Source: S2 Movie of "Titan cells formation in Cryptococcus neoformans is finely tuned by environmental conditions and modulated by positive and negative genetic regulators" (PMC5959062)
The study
The authors set up culture conditions meant to produce titan cells (cell body over 10 µm, against about 5 to 7 µm for typical cells), compare these with titan cells from infected mice, and test environmental and genetic factors.

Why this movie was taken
It is the mouse-derived counterpart of a movie of culture-derived cells. Mice were infected through the nose; 6 days later yeasts were recovered from the lungs and placed without shaking in a dish of fresh minimal medium at 30°C. The strain is not stated for this movie (probably the reference strain H99O). Single panel, transmitted light (phase), greyscale, no fluorescent marker. TC = titan cell, NC = typical cell. One picture every 5 min, ×400; the caption says 24 h, but the printed clock (h:min:s) runs from 0 to about 17 h 55 min. The printed bar reads 100 pixels; the caption gives the white bar as 10 µm, and it is unsure whether this is the same bar.

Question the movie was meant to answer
What do titan and typical cells taken from the lung do in fresh medium, do they bud and how often, and what size are any daughter cells?

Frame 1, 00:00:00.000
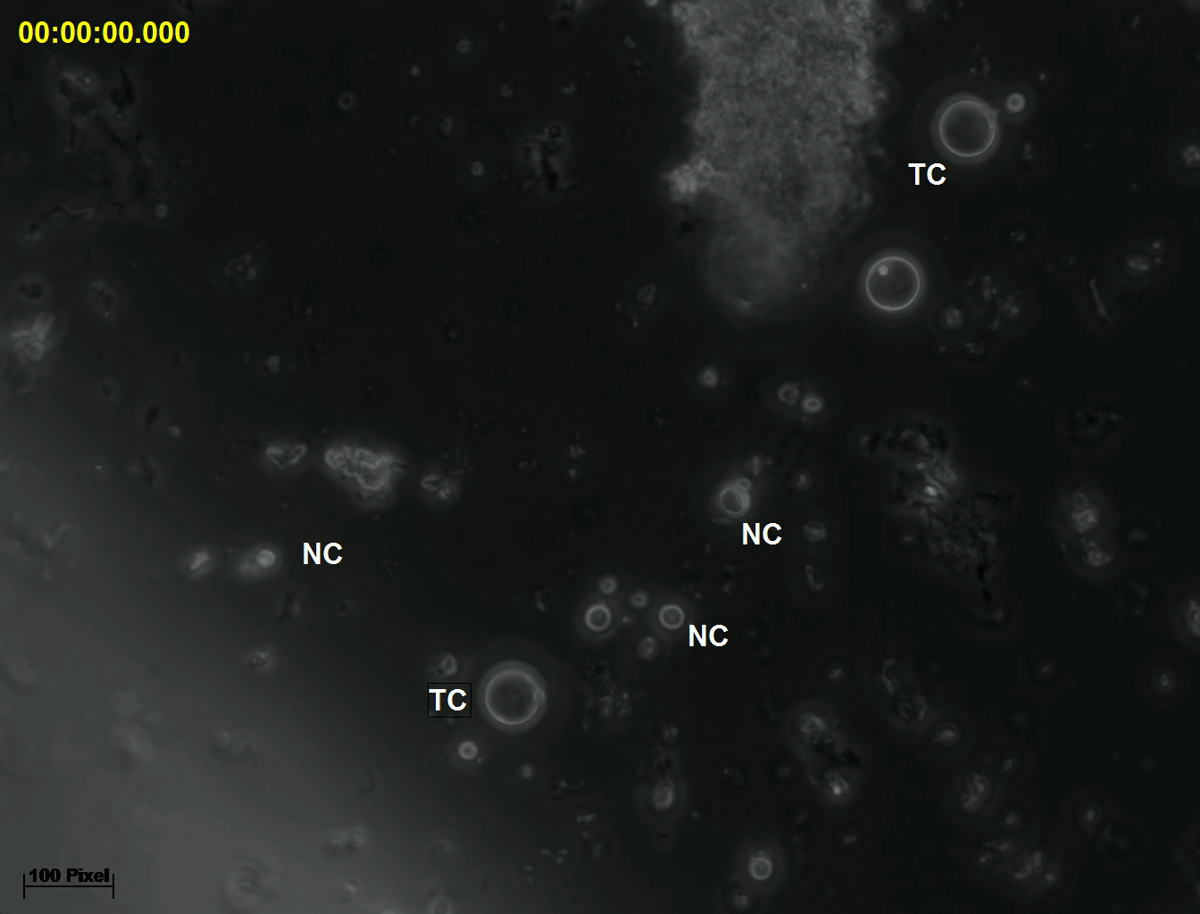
These are two forms of one budding yeast, *Cryptococcus neoformans*, just moved from a mouse lung into cell-free medium. In other work, titan cells form in the lung as growth and DNA replication outrun division, giving large, polyploid cells with a thickened wall, a dense capsule and often one large vacuole. They are too big for most phagocytes to engulf, yet they can bud off typical-sized daughters, often with reduced DNA content (PMC5959070). Typical cells bud in the usual way: a bud emerges, enlarges, receives a nucleus and separates. Fresh minimal medium at 30°C removes host signals and supplies nutrients, so the movie tests whether each form still divides, how often, and what it produces.

At time zero the labelled titan cells, and an equally large unlabelled neighbour, are rounded and smooth-walled, roughly two to two and a half times the diameter of the typical cells. Both labelled titan cells carry a small bump at one edge, possibly an emerging bud: bright on the lower one, fainter on the upper one and facing a small cell that lies free of the wall, whose parentage cannot be judged yet. The unlabelled large cell has no bump. One typical cell has a small body against it that is probably a bud. The irregular clumps around them are probably lung material. Capsules cannot be measured here, because phase halos mimic them, and no division has yet been seen.

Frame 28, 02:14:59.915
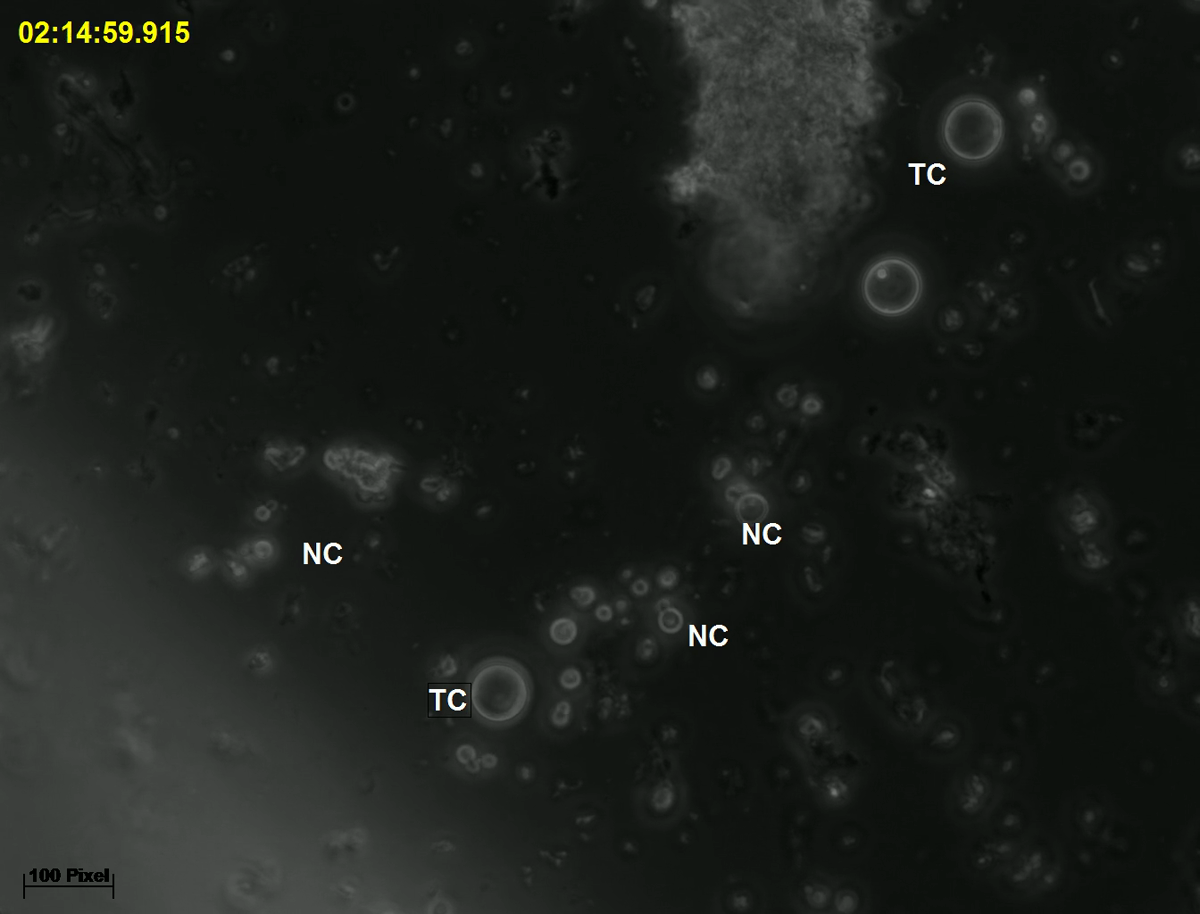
Both titan cells are dividing, and quickly. The bump on the lower one was indeed a bud: it enlarges and is free by 0 h 50, a second bud shows at the same edge by about 1 h 10 and is free by 2 h 10, 80 min later. The upper titan cell releases daughters from one side at 1 h 00 and 2 h 05, making its original small neighbour a probable earlier daughter.

These daughters leave at only about a third of their mother's diameter, somewhat smaller than the typical cells from the lung, while the mothers do not measurably enlarge. Growth is therefore directed into the bud, probably by polarised secretion returning to a persistent bud site; whether daughters receive reduced DNA content cannot be seen. The lower cell's first daughter starts its own bud about 55 min after release, whereas its mother rebudded within about 20 min, so the small daughter probably grows for a while before committing to a cycle.

Typical cells bud repeatedly too, surrounding themselves with progeny: one sheds daughters at 0 h 50 and 2 h 00, a pace like the titan cells'. The unlabelled large cell produces none, so large size alone does not predict budding; it may be dormant or dead.

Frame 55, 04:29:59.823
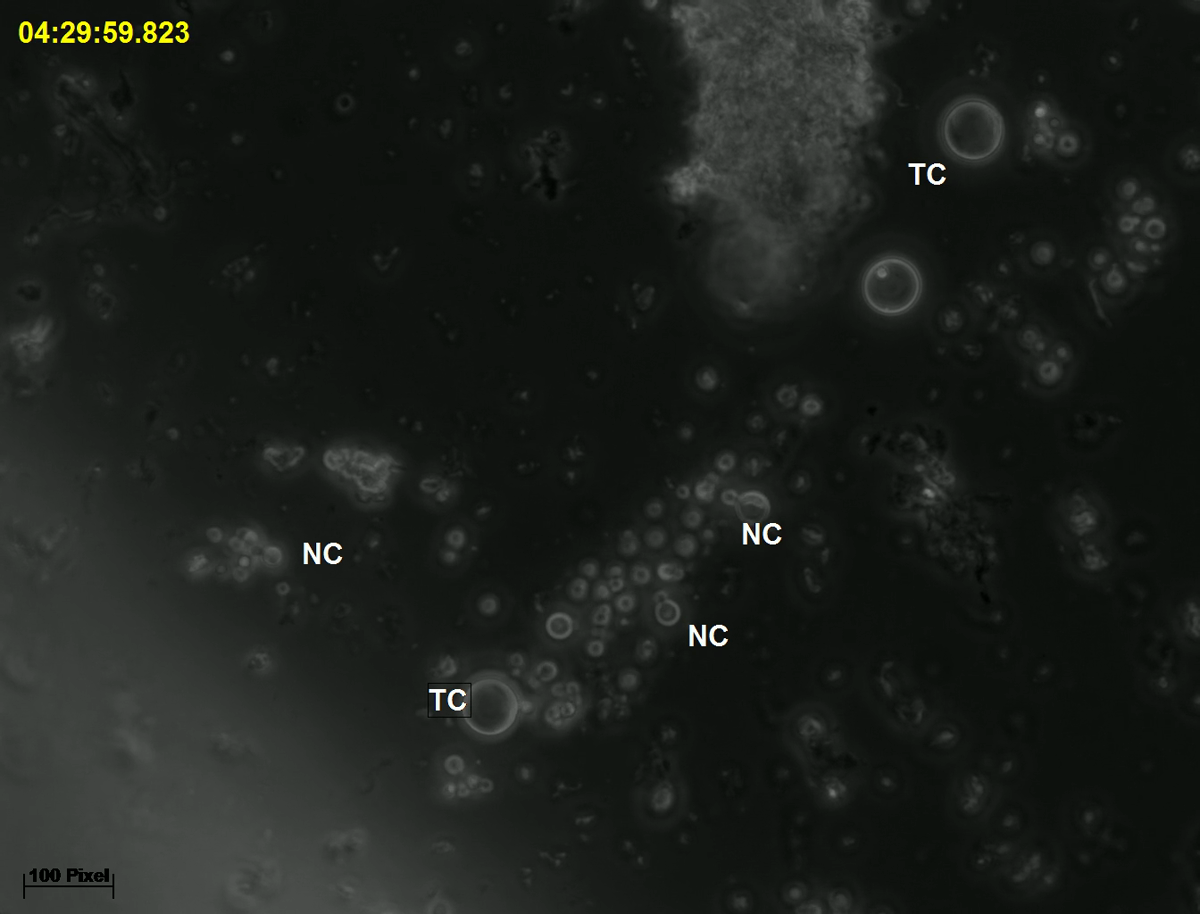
Both titan cells keep budding, at about one daughter every 65 to 75 min, so the early burst was not just the release of buds already begun in the lung. The upper one carries a bud at 3 h 00 and another at 4 h 10, each free within about 10 min. The lower one buds again by 2 h 40, is free by 3 h 25, starts another by 3 h 45 and still has a bud at 4 h 30, always on the side facing its progeny. This supports a persistent bud site, with secretion and wall synthesis probably focused there, since the mothers do not measurably change size. Two typical cells from the lung shed daughters at nearly the same pace, again 65 to 75 min apart.

Each mother adds one daughter per cycle, but the daughters and typical cells also bud, so numbers now multiply: the typical-cell group has at least doubled and is merging with the titan's progeny. The lower titan's first daughter frees its own first daughter only about two hours after its own release, so first cycles are slower than the mother's. A second cluster, probably displaced offspring of the upper titan cell, also expands. No daughter approaches titan size, so in this medium the titan state is not visibly passed on. The unlabelled large cell still has not budded.

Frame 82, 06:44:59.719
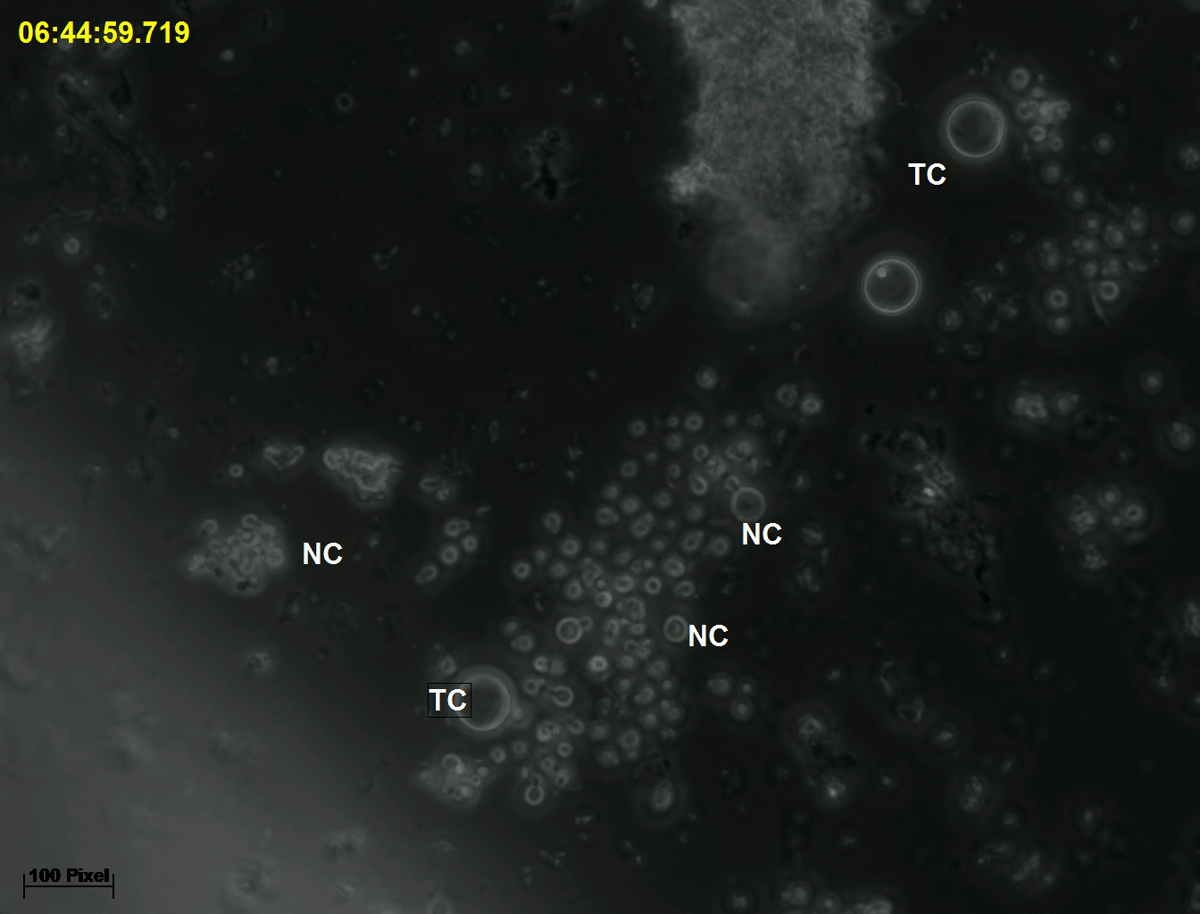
Both titan cells keep a steady cycle after more than six hours, so division is now sustained by growth in the medium rather than by stores from the lung alone. The upper one carries a bud at 4 h 50 and 5 h 15, is bare by 5 h 40, buds again by 6 h 00 and is free by 6 h 45. The lower one sheds its bud by 4 h 50, makes another that is gone by 6 h 00, and is budding again by 6 h 20. That is roughly 65 to 75 min per daughter, still from the same side and without visible change in the mother's size.

The colony around the lower titan cell roughly doubles, because most new cells now come from typical cells and daughters that are budding themselves. Its cells stay spaced apart, probably by capsule, while the left typical-cell group grows as a tight clump. No daughter approaches titan size, and the unlabelled large cell remains inactive.

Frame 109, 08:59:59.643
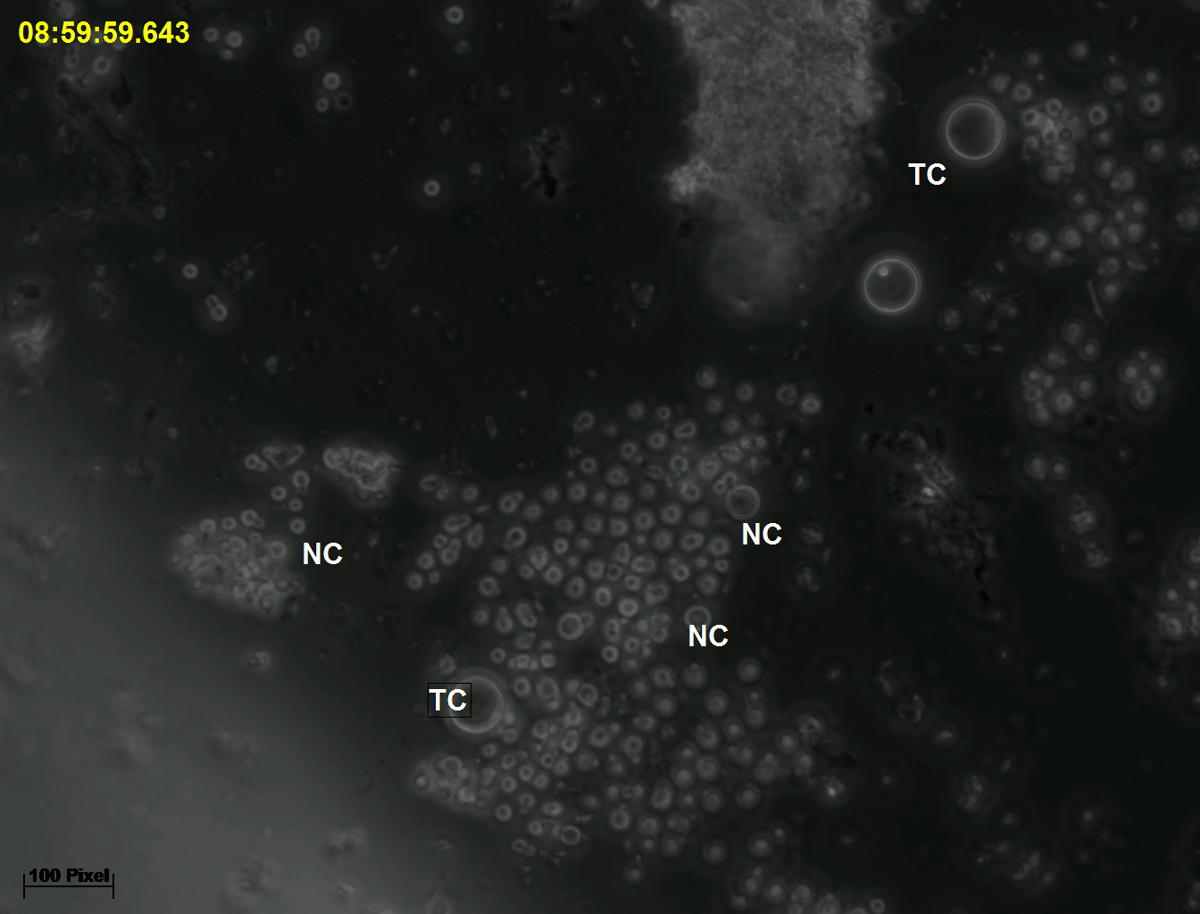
The population is still expanding by repeated budding, with no sign of slowing after nine hours. The upper titan cell frees daughters at 7 h 45 and 8 h 50, still 65 min apart. The lower one frees daughters at 6 h 55 and 8 h 05, and is budding again on its colony-facing side from about 8 h 25; neighbours crowd in but the site stays readable.

One of the typical cells recovered from the lung, next to the marked one at the start, can be followed in the same way: it frees a daughter at 6 h 55, carries the next bud from 7 h 20 and frees it by 7 h 55, and is enlarging a third from 8 h 20 to the end. Since time zero its daughters have come 55 to 70 min apart, against 65 to 80 min for the titan cells, so a titan cell about twice as wide neither buds much faster nor much slower here.

The main colony nearly doubles again and the upper titan's two progeny groups nearly join. The scattered cells newly present far from any mother probably drifted in. Most progeny stay smaller than the marked typical cells, and the unlabelled large cell remains inactive.

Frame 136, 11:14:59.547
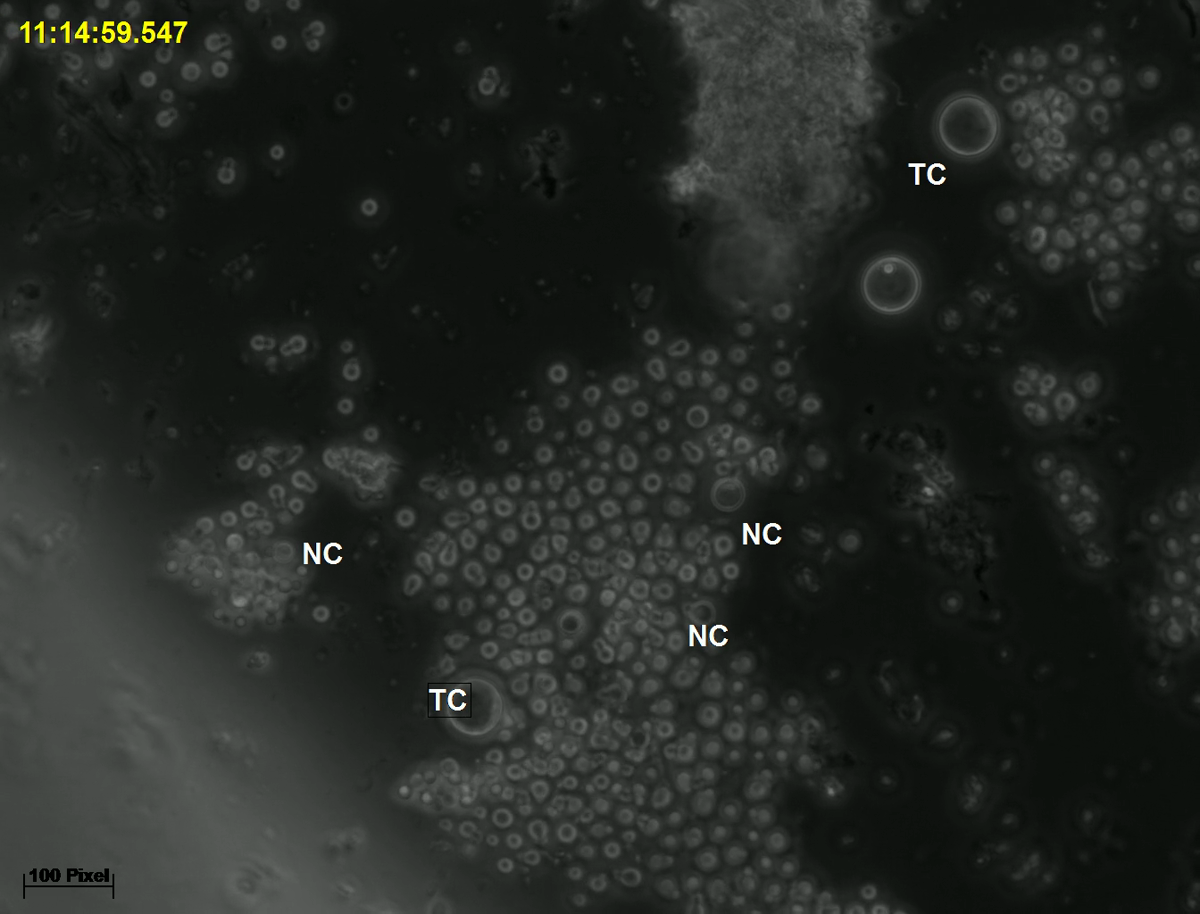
Budding continues past eleven hours, and the colony is now as much filling in as spreading. The gap between the lower titan cell's progeny and the typical-cell group closes, and cells begin to overlap near the centre, so daughters are probably being pushed into a second layer. Overlap makes counts unreliable: a lower apparent gain than before would not prove slower division, and paired cells throughout the colony argue against arrest.

The titan cells themselves keep time. The upper one frees daughters at 9 h 55 and 11 h 05, and the lower one at 9 h 10 and about 10 h 20, then carries a new bud from about 10 h 45, each from the same side as before. Their cycles of 65 to 75 min are thus unchanged although progeny now pack around the bud sites. The upper marked typical cell has a pair of smaller cells joined to its budding side from before 10 h 10 until 10 h 50; the pair comes away at 10 h 55, so here a daughter probably budded before leaving its mother.

The isolated cells shift position between frames, supporting drift as their origin, and several now bud far from the colony. Still no progeny approaches titan size, and the unlabelled large cell stays inactive.

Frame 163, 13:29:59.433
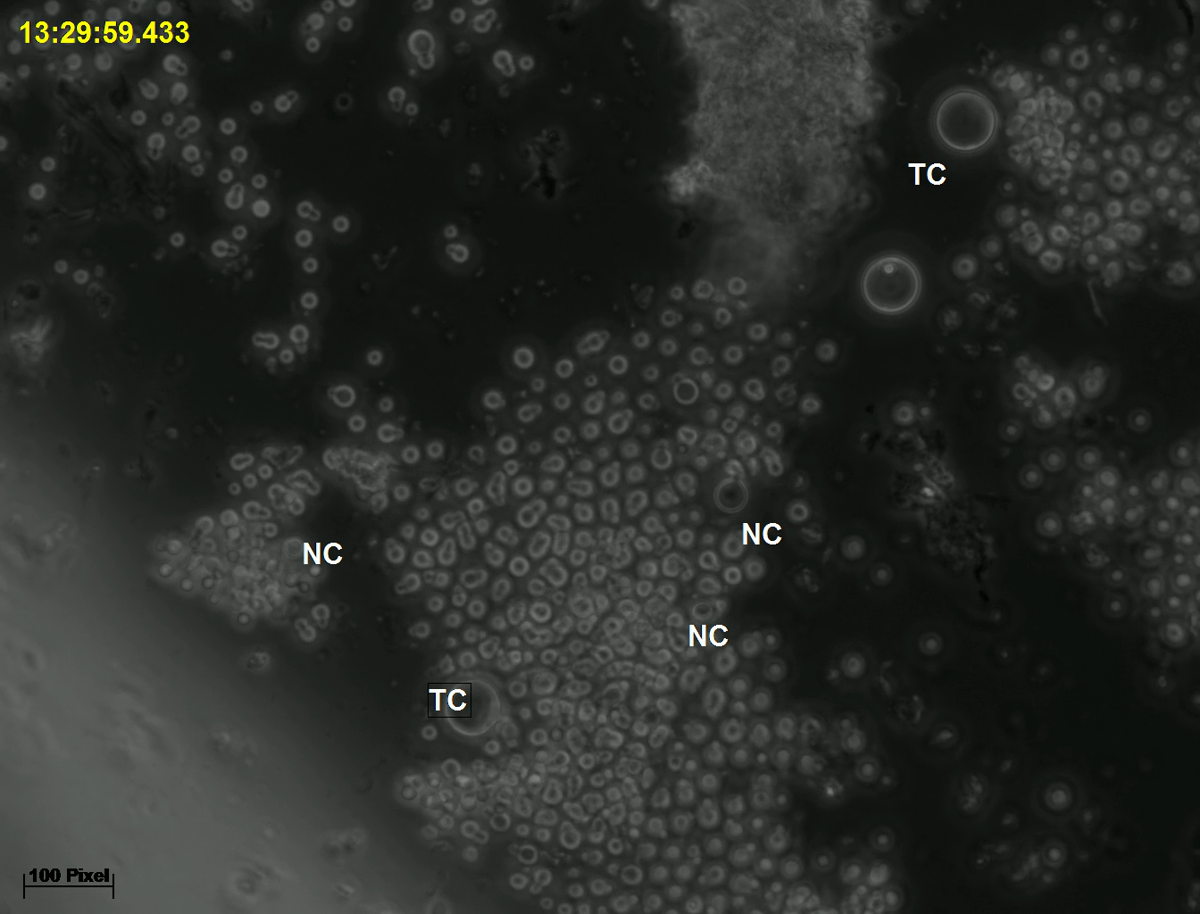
Growth continues at 13 h 30, and the dish now gains cells by two routes: local budding and arrivals from elsewhere. Open medium beyond the left typical-cell group fills with scattered yeasts, many of them in mother-bud pairs. One lone cell travels steadily to the main colony's edge with no clear bud on the way. A larger cell follows a similar route and appears to start budding only at the end. These yeasts have no swimming machinery, so fluid flow probably carries them, and local counts overstate division. A small group that stays in place still gains cells, so budding is real there too.

The titan cells give a cleaner measure than counts: the upper one frees daughters at 12 h 20 and 13 h 25 and the lower one at 11 h 35 and 12 h 45, so both keep their earlier rhythm of about 65 to 75 min from the same sites. The upper titan cell's two progeny groups have merged. The central colony becomes denser and more layered, yet budded cells persist, so nutrients are probably not yet limiting. No progeny reaches titan size, and the unlabelled large cell remains unchanged.

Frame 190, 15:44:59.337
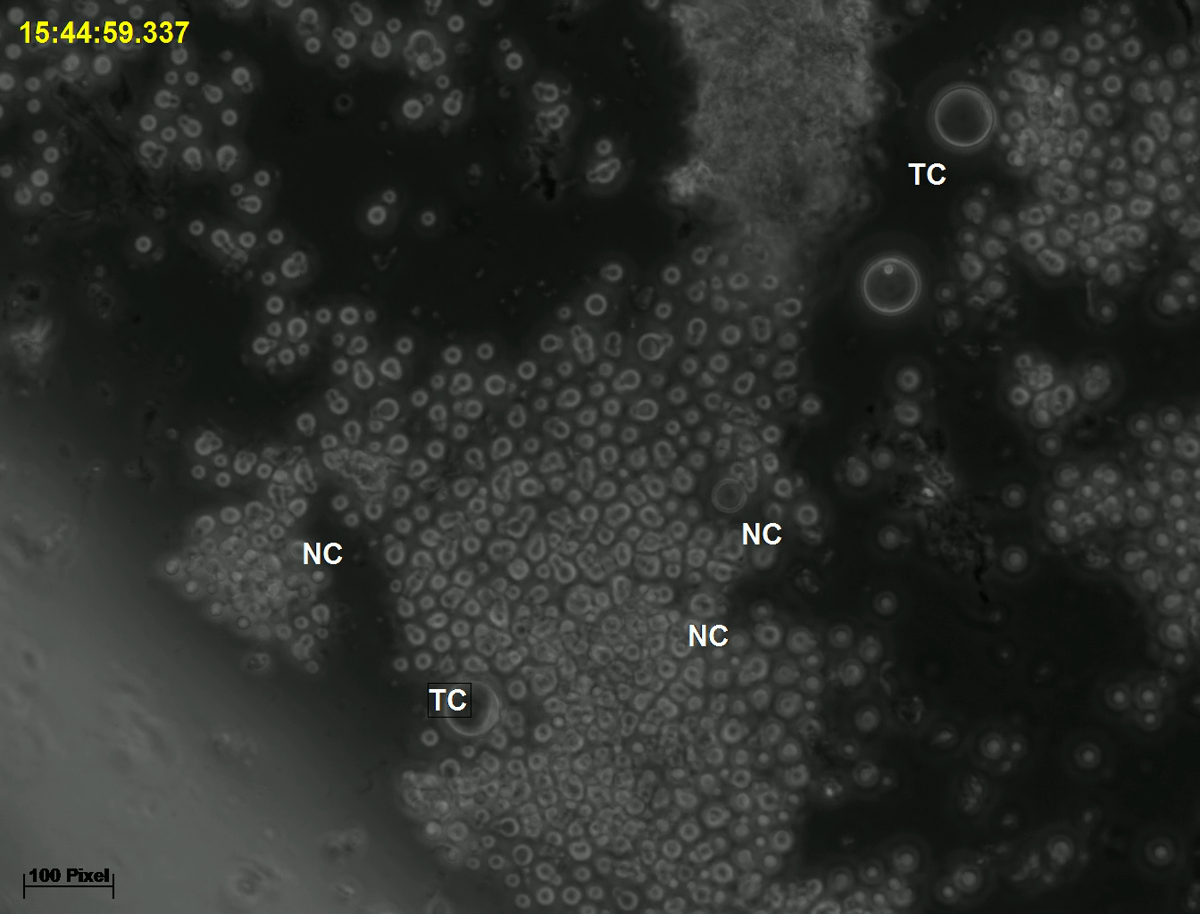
The colony is still gaining cells by division and by capture of arrivals, and it now grows more by thickening than by spreading. A mother-bud pair travels across open medium and reaches the colony's upper edge by about 14 h 15, its bud still attached. A larger budded cell drifts in and then holds its place beside the colony. Such cells, joined by others, close much of the gap above the left typical-cell group. Their cycle evidently continues in transit, probably because budding needs nutrients but no firm attachment.

The left typical-cell clump barely widens and the colony centre becomes more overlapped, so daughters are probably stacking upward; slowed division inside these groups cannot be excluded. Budded cells remain common at the margins, arguing against general starvation.

The upper titan cell argues the same: it frees daughters at 14 h 30 and 15 h 35, again 65 min apart and from the same side. The lower one probably frees daughters near 13 h 55 and 15 h 00, though packed progeny make its later cycle less certain. Neither measurably changes size, no daughter approaches titan size, and the unlabelled large cell remains inactive.

